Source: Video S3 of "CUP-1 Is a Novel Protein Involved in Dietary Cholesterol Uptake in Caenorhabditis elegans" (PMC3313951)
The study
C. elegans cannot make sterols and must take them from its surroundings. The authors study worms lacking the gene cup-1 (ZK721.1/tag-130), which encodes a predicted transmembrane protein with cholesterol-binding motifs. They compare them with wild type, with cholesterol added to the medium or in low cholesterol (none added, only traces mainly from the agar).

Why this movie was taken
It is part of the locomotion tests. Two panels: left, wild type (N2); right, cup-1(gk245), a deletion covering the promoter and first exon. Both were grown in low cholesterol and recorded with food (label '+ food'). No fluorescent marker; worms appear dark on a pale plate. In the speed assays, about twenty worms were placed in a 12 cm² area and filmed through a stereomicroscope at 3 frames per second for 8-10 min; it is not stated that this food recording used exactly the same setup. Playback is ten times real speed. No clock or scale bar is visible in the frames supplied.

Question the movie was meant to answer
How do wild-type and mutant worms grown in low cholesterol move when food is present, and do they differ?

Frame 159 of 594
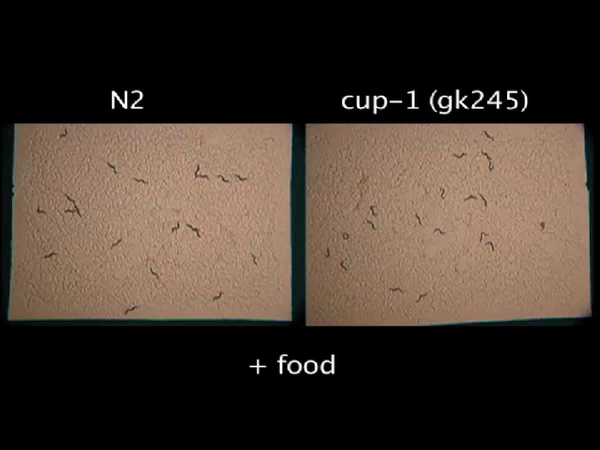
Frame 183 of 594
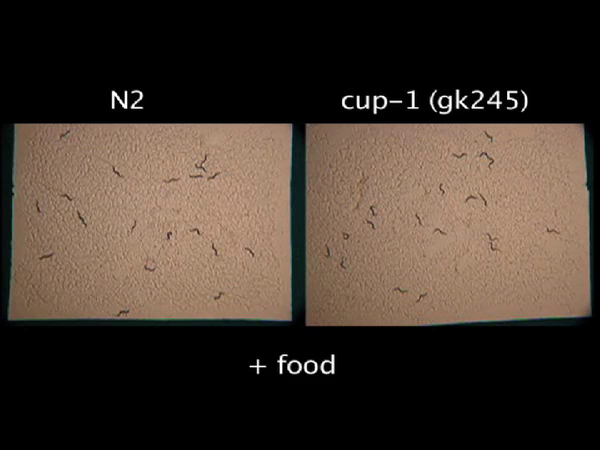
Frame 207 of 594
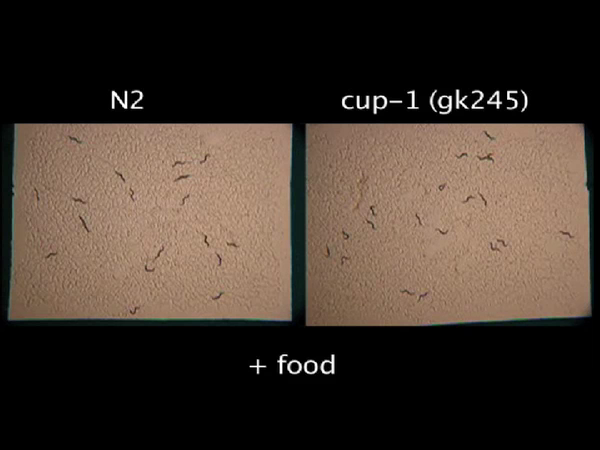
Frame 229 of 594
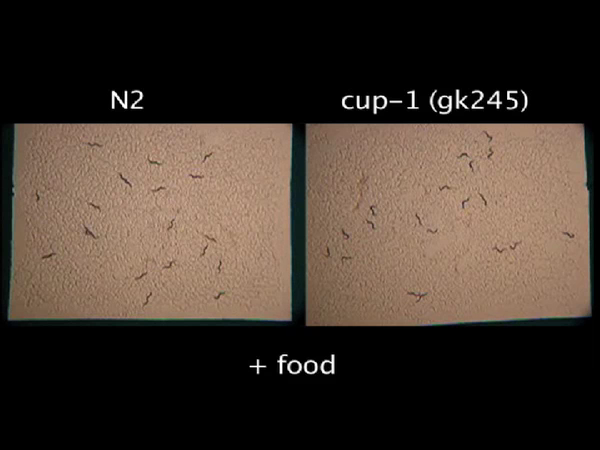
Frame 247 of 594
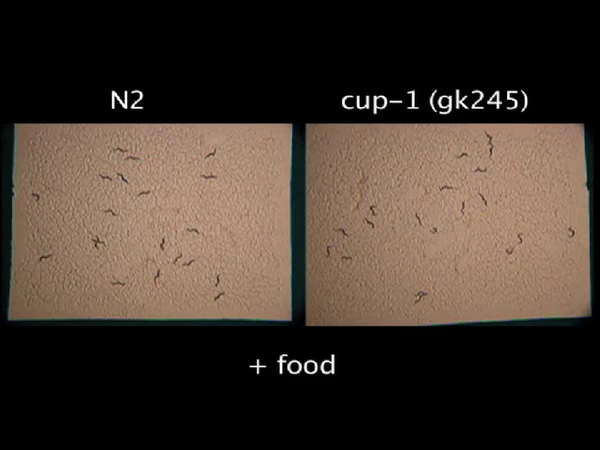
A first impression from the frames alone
Cup-1 mutants on food cover far less ground although every locomotor element can be seen. Seen: wild-type worms redistribute across the lawn, while roughly eight mutants end within about half a body length of where they began. Yet mutants crawl, turn, coil, uncoil and slide past neighbours. The gap comes both from fewer moving worms and from slower movement in those that move. Known: food slows crawling through dopamine, serotonin and peptide signals. Inference: lost CUP-1 may lower a motor-drive or arousal set point rather than remove a locomotor module. My earlier notes put the deficit as larger here than in the companion film without food, so food may amplify it. There is one plate per strain, and sterol dependence is not tested here.

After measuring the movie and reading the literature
Eight of nineteen cup-1 mutants stayed put on food
On one bacterial lawn about eight of nineteen cup-1 mutant worms held one spot for most of the film, against about one of nineteen wild-type worms and none of either strain in two films without food, but with a single mutant plate, where standing still was concentrated in the left and middle, neither food nor the gene can yet be named as the cause.

Missing tests come first. The film has one food plate per strain, no cholesterol-fed plate with food, no rescue and no tap during rest. Cause and mechanism are therefore untested.

Worms on bacteria alternate between roaming and dwelling, and dwelling has not been seen off food. Here about 8 of 19 mutants kept one spot for over 80% of frames 159-590, against about 1 of 19 wild-type worms. Mutants averaged a third of wild-type speed (0.33, 0.23-0.45) and covered less than half the ground. The first reader was right that the gap has two parts: leaving out tracks that hardly moved, mutants still went at half wild-type speed. Drift, tracking and body size do not explain it. Most residents flex or coil slowly, so are alive; one was almost motionless.

The paper reports the slowness and calls the difference independent of food, citing this film and unshown data; its plots show only worms without food. My measure of the food-free low-cholesterol film gives 0.65, close to the published 36% drop. Against that film the deficit on food is about twice as large (ratio of ratios 0.48, 0.32-0.70). But the cholesterol-fed, food-free film gives 0.32, no different from food (0.96, 0.62-1.45), and far from the published 0.61. Mean speed therefore does not show that food enlarges the defect.

What sets the food film apart is how long worms stay. Over 271 frames 8.5 of 19 mutants were residents on food; 0 of 16 and 0 of 10 were without food. Over 70 frames pauses also occur in wild type on food and in mutants without food, so duration is the difference.

One added test weakens a purely genetic reading. Mutants were three times slower in the left third of their plate than in the right; wild-type worms were not. Residents seemed to sit on rougher lawn, though that measure is biased beside them. The wild-type lawn looked rougher overall, which speaks against a thicker mutant lawn but does not exclude local conditions or placement.

My inference is general slowness plus long dwelling or rest on food in some mutants. Nearest papers are the source and the roaming/dwelling study; what is left as new is the resident class, on one plate. A lead is that NHR-8 knockdown raises satiety quiescence, and CHUP-1 and NHR-8 serve the same cholesterol response in immunity. No paper linking cup-1 or adult sterol shortage to dwelling was found.

The deciding test: replicate uniform lawns with and without food and cholesterol, with rescue, scoring the resident fraction separately from speed, then tapping residents.

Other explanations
1. The paper's view: general slowness with no food interaction, plus an unusual mutant plate. For: S1 ratio as low as S3's; one plate; bootstrap over tracks. Against: long residents only on food. About 25%.
2. Local lawn or placement. For: mutants 0.008/0.011/0.026 BL per frame in left/middle/right thirds; most residents lie left or centre; residents sit on rougher-looking lawn than moving mutants (7.8 against 6.5, p = 0.019) and speed falls with roughness (0.020, 0.013, 0.008). Caution: the roughness measure can be inflated beside residents, where lawn is hidden. Against: the N2 lawn looks rougher overall (7.6 against 6.5) with a similar left-right trend, but N2 is not slow on the left; moving mutants passing near residents slow only slightly (0.019 against 0.023). A thicker mutant lawn is therefore not supported, but roughness is not thickness. About 20%; it could also be the food effect itself.
3. Sick, injured or dying animals. For: one nearly motionless worm; mutants are stress-sensitive (Fig 3C). Against: most change posture; paper states normal tap and touch responses. About 5% as a full account.
4. Smaller bodies: rejected, length 14.1 against 14.8 px; ratio 0.30 with N2 length.
5. Drift, camera or tracking: rejected.

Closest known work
Nearest: PMC3313951 (source, opened): same strain and slowness with and without food; says the difference is independent of food. Left as new: 8 of ~19 mutants resident on food, unseen without food, on one plate.
PMC2762077 (opened in passages): wild-type roaming and dwelling on food, no dwelling off food, internal nutritional signals. Same kind of state; no cup-1 or sterols.
PMC4838937 (opened in passages): nhr-8 knockdown raises satiety quiescence 1.26-fold; a sterol-related lead only.
PMC7195545 (opened in passages): CHUP-1 and NHR-8 needed for cholesterol's effect on immunity; no locomotion passage found.
PMC9886303 (opened in passages): grk-2 mutants show more quiescence and less exploration; different gene.
PMC5714486 (opened in passages): CHUP-1 does not carry dsRNA; no locomotion passage on it found.
PMC11291935 (opened in passages; abstract): ncr-1 loss and low cholesterol give smaller synapses; a possible cause of general slowness.
Searches found no paper on dwelling or quiescence in cup-1/chup-1 or sterol-starved adults.

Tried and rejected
First crops for S1/S2 were wrong, redone. Body size, drift and broken tracks rejected as causes. Gradual settling rejected: mutant quarter means 0.013, 0.015, 0.014, 0.012; N2 slowed slightly, 0.046 to 0.035. Idea that averaging over tracks hides the gap rejected: 0.0152/0.0467 = 0.33, same as time weighting. 'Food enlarges the speed deficit' is rejected as a general claim: true against S2, not against S1. A uniformly thicker mutant lawn is not supported, but place-dependence within the mutant plate is real.

